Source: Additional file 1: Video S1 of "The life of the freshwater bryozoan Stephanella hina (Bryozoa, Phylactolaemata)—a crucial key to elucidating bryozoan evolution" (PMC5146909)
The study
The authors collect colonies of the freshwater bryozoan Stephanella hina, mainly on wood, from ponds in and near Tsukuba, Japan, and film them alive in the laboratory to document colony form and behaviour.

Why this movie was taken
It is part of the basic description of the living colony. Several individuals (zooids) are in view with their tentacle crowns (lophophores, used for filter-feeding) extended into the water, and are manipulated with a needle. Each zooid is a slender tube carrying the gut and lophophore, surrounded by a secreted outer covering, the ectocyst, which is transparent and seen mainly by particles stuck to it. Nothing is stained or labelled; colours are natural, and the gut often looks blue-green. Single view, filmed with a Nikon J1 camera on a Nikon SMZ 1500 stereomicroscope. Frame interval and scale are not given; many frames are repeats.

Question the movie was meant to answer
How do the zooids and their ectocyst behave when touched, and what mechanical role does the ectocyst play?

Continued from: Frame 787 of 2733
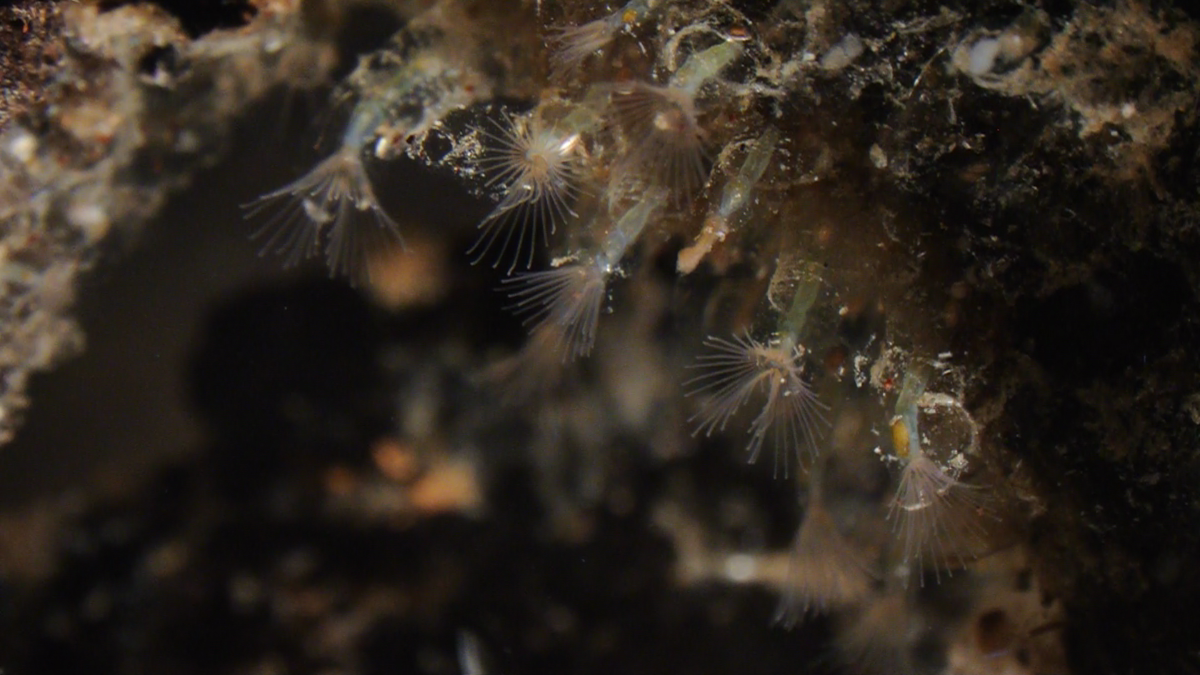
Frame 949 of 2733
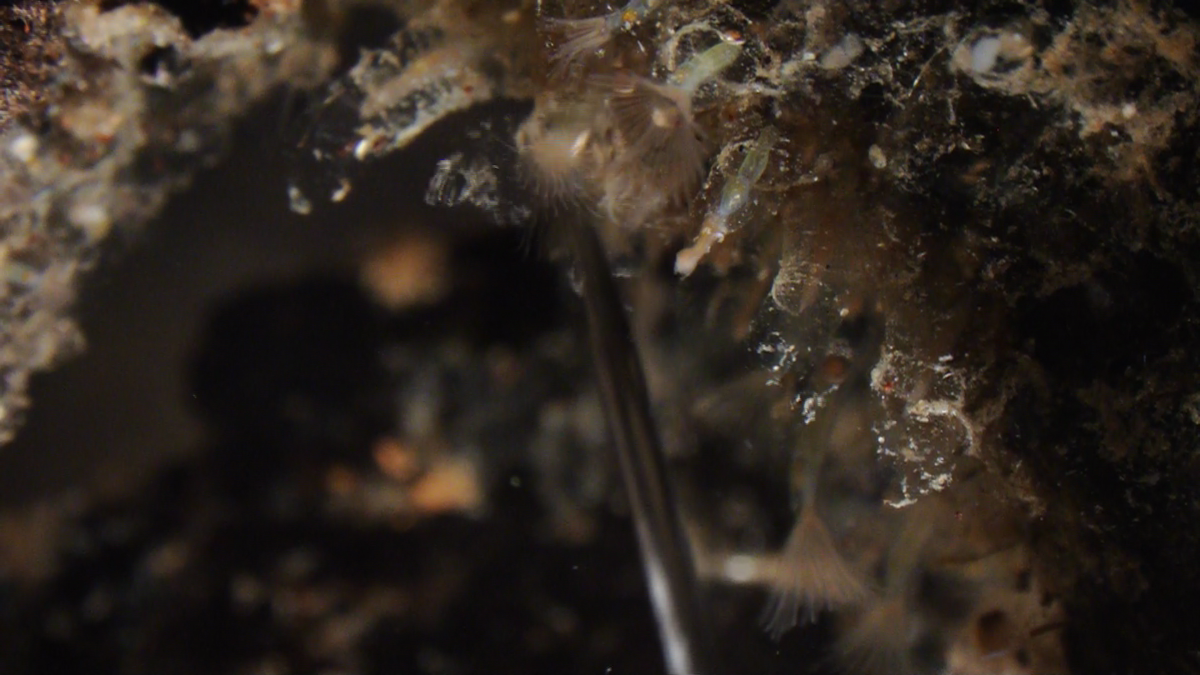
Direct touch now triggers the retraction that rocking never did, one zooid at a time as the needle reaches each. The needle tip meets the central crown, and that zooid is gone five frames later while its yellow-bodied neighbour is still spread; the needle moves beside this neighbour, and within the next five frames it has withdrawn too. The guts and yellow body vanish with the tentacles, as expected of phylactolaemate retractors, which insert along the gut as well as the crown base (PMC7317743).

The response stays local. The needle, out of focus, then works behind the sharp middle crown: the deeper, defocused crown there retracts, while the sharp one stays open. The outermost zooid stays open at first contact and withdraws only when the needle pushes on and shifts the wood beside it; the middle one withdraws last, when the needle runs up through it. Crowns not yet reached keep feeding, and the blunt-tipped one stays out. This gives no evidence for a signal passing between zooids.

The ectocyst does not follow the animals inward. Its grains still hang roughly where the crown bases were, outlining emptied, somewhat crumpled sleeves, and the ring beside the yellow-bodied zooid is part of such a sleeve. It keeps some form without the body inside; load-bearing remains unproven.

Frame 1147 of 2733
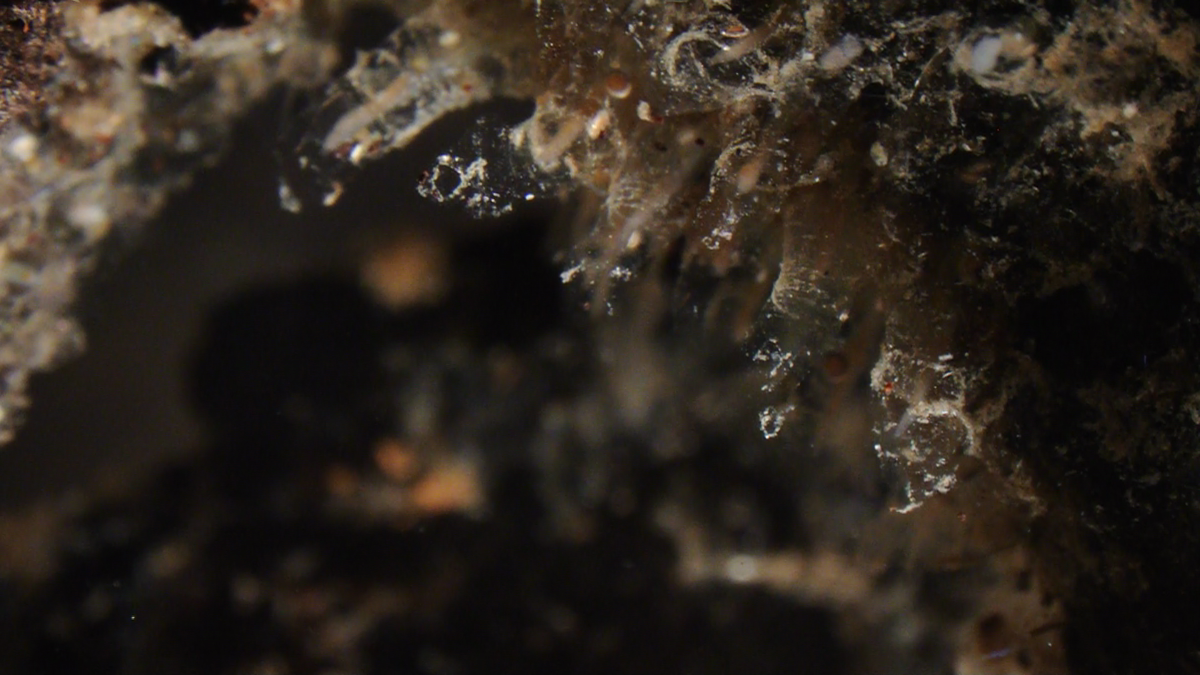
The colony has now gone into full retreat, with every recognisable polypide withdrawn as the needle is led from one to the next. The crowns near the wood go first as the needle works among them, including the blunt-tipped zooid, whose gut disappears. Even without a visible fan it can retract, so its retractor muscles probably work, although the state of its tentacles remains unknown. The defocused crown farther along the wood stays open through this, and withdraws only when the needle is brought back to it. The staggered order thus follows the needle, which points to each zooid responding to its own contact or to water pushed at close range, not to a colony-wide signal.

After the needle leaves no crown re-emerges beyond its sleeve, so withdrawal outlasts the stimulus. Within some sleeves, however, pale closed tips are already creeping outward by the end, as at the outermost zooid. In phylactolaemates, re-eversion needs pressurisation of the coelom by body-wall muscle (PMC7317743).

The ectocyst stays outside. Grains still hang where stalks stood, and several sleeve ends show small rings, probably collapsed or narrowed openings. They hold almost still without polypides inside, so the covering can support its own shape in quiet water; whether it supports an extended zooid is untested.

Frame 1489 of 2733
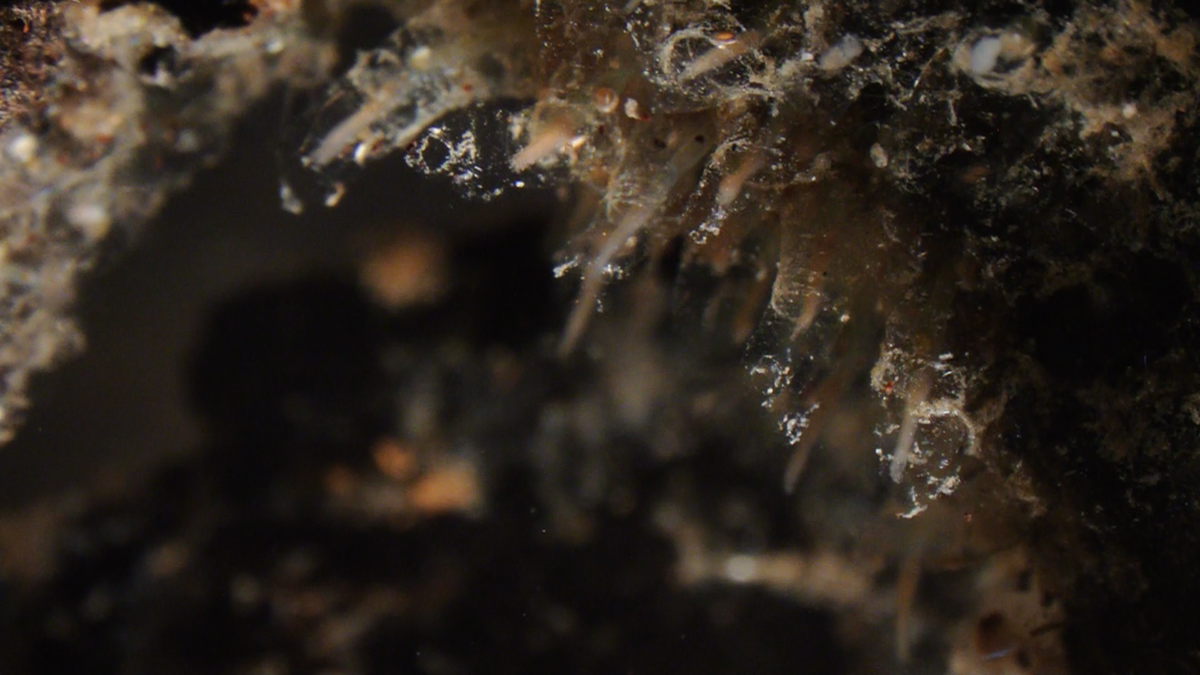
The zooids are now coming back out, slowly and still closed. Narrow, pale rods lengthen from several sleeves, most clearly one that pushes steadily past a grain cluster in the middle of the group and ends well beyond it. Its tip is out of focus, so it probably belongs to the deeper zooid behind the middle one, whose own sleeve end carries the grains. The rods are probably bundled tentacles, because none has opened into a fan and no gut has clearly followed. Each withdrawal took five frames or fewer, whereas this advance runs through the whole interval of some 340. That asymmetry fits fast retractor muscles opposed by gradual coelomic pressurisation from body-wall muscle.

Timing differs between zooids: this rod leads, while others nearer the wood's outer end and beside the yellow-bodied zooid's former position extend less, and the first-touched central zooid shows only a tip far inside its sleeve. Each zooid therefore seems to recover on its own schedule.

One rod emerges through or behind the grain-marked ring, supporting its identity as part of a sleeve. The ring barely moves. The small grain ring at the central zooid's sleeve end loosens into an irregular cluster, although the rod passing it is a deeper zooid's; slack in the compliant ectocyst, slight pressure from the central animal within, or a nudge from the passing rod could each do this.

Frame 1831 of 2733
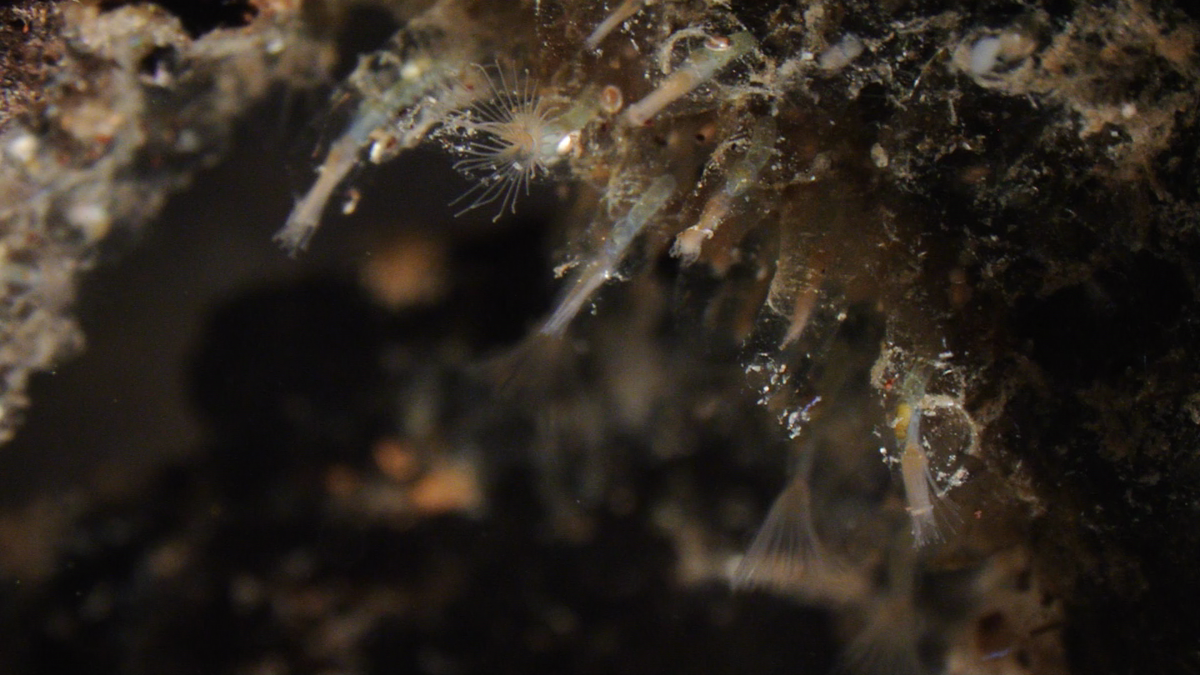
The zooids are completing re-eversion and returning to feeding posture in stages: the bundled crown emerges, the gut follows, and the tentacles then spread. In the middle of the group two animals overlap. The leading rod belongs to a deeper zooid, which opens first into a defocused fan; in front of it the middle zooid's own sharper bundle follows, its stalk filling with a blue-green gut while its crown stays closed. Closer to the wood's outer end, a zooid first advances as a tight, pale bundle, loosens at the tip, then opens abruptly into a full crown. This confirms that the rods were bundled tentacles. Coelomic pressure probably drives the slow advance, with release and local lophophore muscles spreading the tentacles.

Recovery stays staggered: deeper crowns have opened, while the outermost zooid is extended but barely parted, and the blunt-tipped one is out again with the first sign of short tentacles at its tip. The yellow body returns with its zooid, supporting movement of crown and gut together.

The opening crown displaces its grain-marked mesh, whereas the ring beside the yellow-bodied zooid hardly changes. The ectocyst thus appears to yield locally as animals push through, while keeping enough form for reuse.

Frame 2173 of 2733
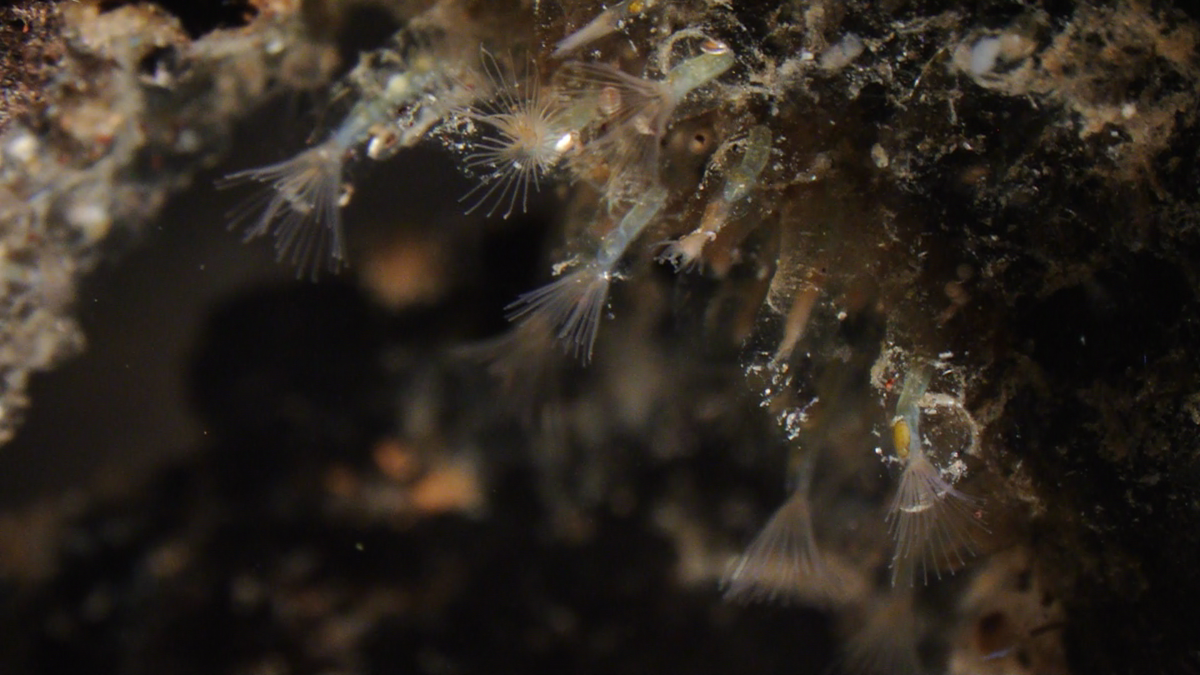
The zooids are switching from eversion to feeding posture, each crown unfurling in turn once its stalk is out. The middle zooid spreads first, along with the yellow-bodied one; the outermost loosens slowly at its tips, then splays quickly, and the zooid nearer the wood opens later still. Each then holds its fan steady. The sequence fits coelomic pressure extending the animal, with lophophore muscles and tentacle elasticity probably doing the final spreading. The middle zooid's tight bundle becomes its own sharp fan in front of the deeper, defocused one.

Recovery is incomplete: one short crown, on the same stalk and gut as the blunt-tipped zooid, is only parting at its tips, and a tapered tip in the sleeve of the central zooid stays closed.

The ectocyst grains at the middle zooid's crown base barely move as its tentacles open beyond them. The sleeve probably reaches about that far, encasing the stalk while leaving the tentacles free. That would suit a supporting role, though load-bearing is still untested.

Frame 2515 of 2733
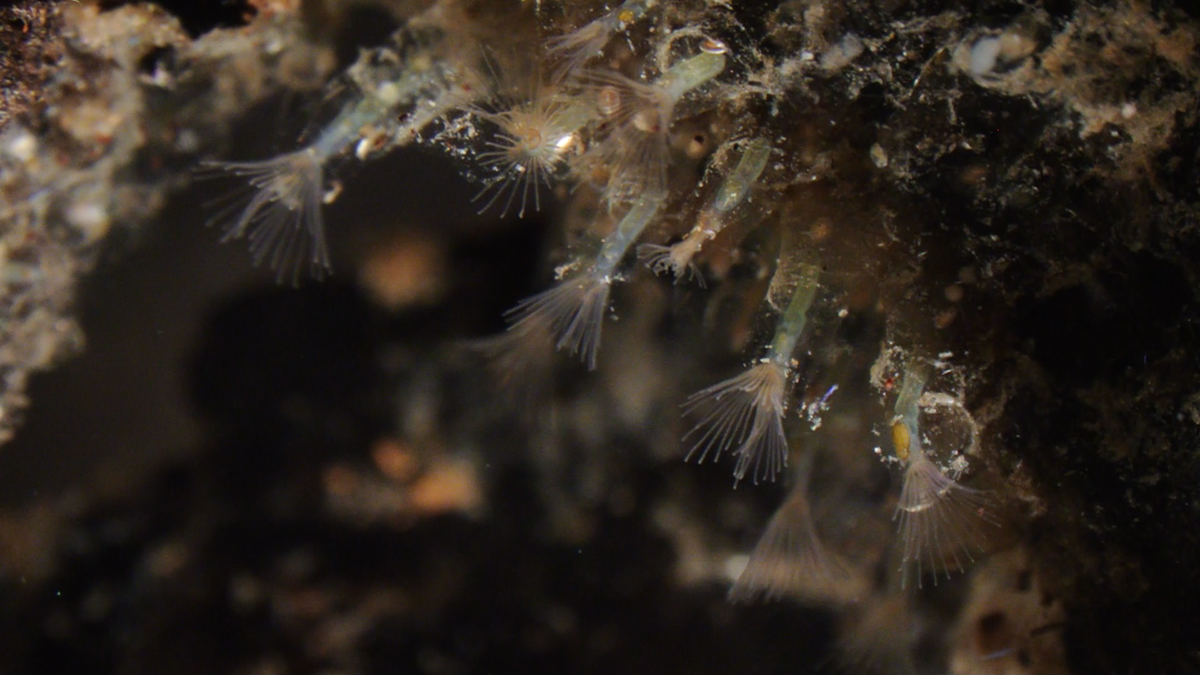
The last sharply focused zooid to lag, probably the central one that was touched first, is re-everting and returning to its feeding posture. Its closed tentacle bundle pushes steadily past the hanging grains, the blue-green gut follows, and the tips loosen before the crown splays quickly at the end. Coelomic pressure probably drives the advance. Another closed bundle close to the wood also unfurls, while neighbours keep feeding.

The ectocyst yields as this animal passes: some grains come to lie around its crown base, while the main cluster is pushed aside. A wrinkled, grain-marked band remains higher up around the stalk. The collapsed sleeve is probably being refilled from within and may brace the stalk while leaving the tentacles free, although its load-bearing role remains unproven.

The short crown parts a little more and tilts, but its tentacles stay stubby. This qualifies my frame 2173 reading of incomplete recovery: they may be damaged, regrowing or immature. It could be the earlier blunt-tipped zooid.

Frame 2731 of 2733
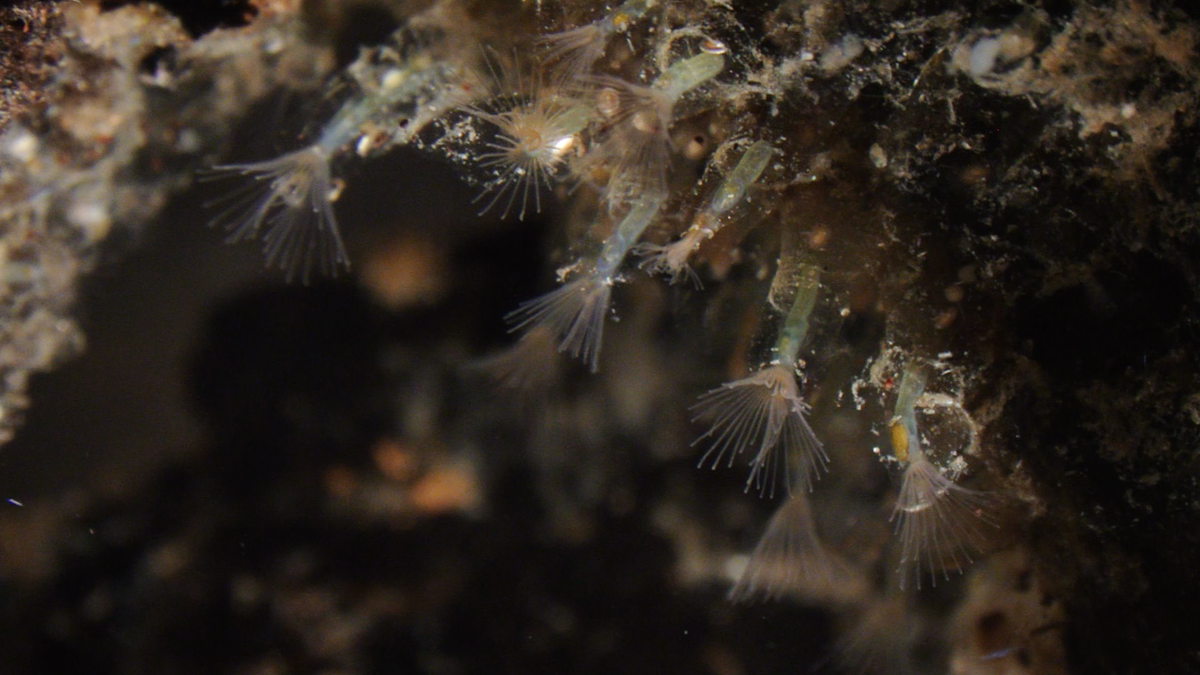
The colony has returned to feeding posture, and the central zooid is now adjusting its open crown rather than still everting. Its gut and crown base hold nearly the same extension while the fan slowly swings toward the yellow-bodied neighbour and broadens, its tentacles falling into two groups, probably the two lophophore arms inferred at frame 787. With the wood still, lophophore or body-wall muscles could do this, perhaps aided by weak currents. The outermost crown also tilts gradually, while the other crowns mostly hold steady. The short crown remains stubby, so slow unfurling looks a less likely explanation than short or damaged tentacles.

The grain cluster beside the central crown drifts toward the yellow-bodied zooid and then settles there, perhaps compliant ectocyst relaxing or loosely attached material carried by water. The wrinkled band and crown-base grains stay around the stalk. The sleeves thus survive withdrawal and are reoccupied, consistent with flexible support, but their load-bearing role was never directly tested.

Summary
Each zooid is a hydraulic tube. In phylactolaemates body-wall muscle pressurises the coelom to push the crown and gut (the polypide) out, and retractor muscles haul them back (PMC7317743). The ectocyst is a secreted sleeve that stays outside.

At frame 1 most crowns are spread. From about frame 226 the whole specimen is jolted and rocked, background included, and the motion dies away after about 445; soft stalks swing and no open crown withdraws. The needle appears by 787. It reaches the central zooid first, which is gone within five frames (816–821), then its yellow-bodied neighbour (821–826), then a deeper crown, the outermost zooid and the middle one (by 951). Led on among the rest, it empties every recognisable sleeve by about 1006.

Closed tentacle bundles are creeping inside some sleeves by 1147 and outside by 1489. Most crowns are open again some 800–1,100 frames after withdrawing; the first-touched central zooid takes about 1,700 (open by 2515). At 2731 the colony is back in feeding posture. Retraction is therefore at least a hundred times faster than recovery. Frame interval is unknown, so I cannot give speeds.

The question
The movie answers the behavioural half. Needle contact triggers fast withdrawal of crown and gut, zooid by zooid in the order the needle reaches them, whereas rocking does not, and recovery is slow and staggered. The ectocyst does not retract with the animal. Its grains stay hanging as emptied sleeves (949–1489), yield as bundles push through (1831, 2515), and again surround the stalks at 2731. The ring beside the yellow-bodied zooid persists throughout.

The mechanical role is only suggested here, because no sleeve was removed. The same study's Video S14 supplies that test: a zooid stripped of its ectocyst and touched shortens its trunk while its crown stays exposed, which the authors put down to the missing fixed point. The retractors arise at the basal attachment (PMC7654017). So the ectocyst probably serves as an anchor against which the retractors pull and as the refuge the polypide is pulled into. In Video S7 an emptied sleeve also stands upright by itself, so it keeps its form; bracing of the extended stalk is still not shown directly.

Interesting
1. The blunt-tipped zooid is the short crown: the same stalk and gut can be followed throughout. It retracts (971–976), re-emerges, and shows stubby tentacles from about 1800 that part further by 2731. The tentacles may be regrowing, damaged or immature. Identity is sure, cause unsure. Daily imaging of tentacle length, with clipped controls, would test this.

2. The response is local and may be graded. A sharp crown stays open while the needle works behind it (866–891) and a deeper crown there retracts, and the outermost zooid tolerates first contact (916–921) before withdrawing as it is pushed. No withdrawal here needs a signal between zooids, though water pushed by the needle cannot be excluded. Confidence in the pattern is good, in thresholds low, because the needle's depth is uncertain. Touching single zooids with a calibrated probe, with and without cut connections, would test this.

3. Zooids tolerate strong swaying yet retract around the needle. The same study's Video S12 reports the same tolerance when the dish is shaken. Receptors may discriminate local contact from whole-stalk bending, or rocking may simply be too weak, or the animals may have habituated. The contrast is clear, the mechanism a guess. Calibrated flow pulses and point touches, in random order on rested colonies, would test it.

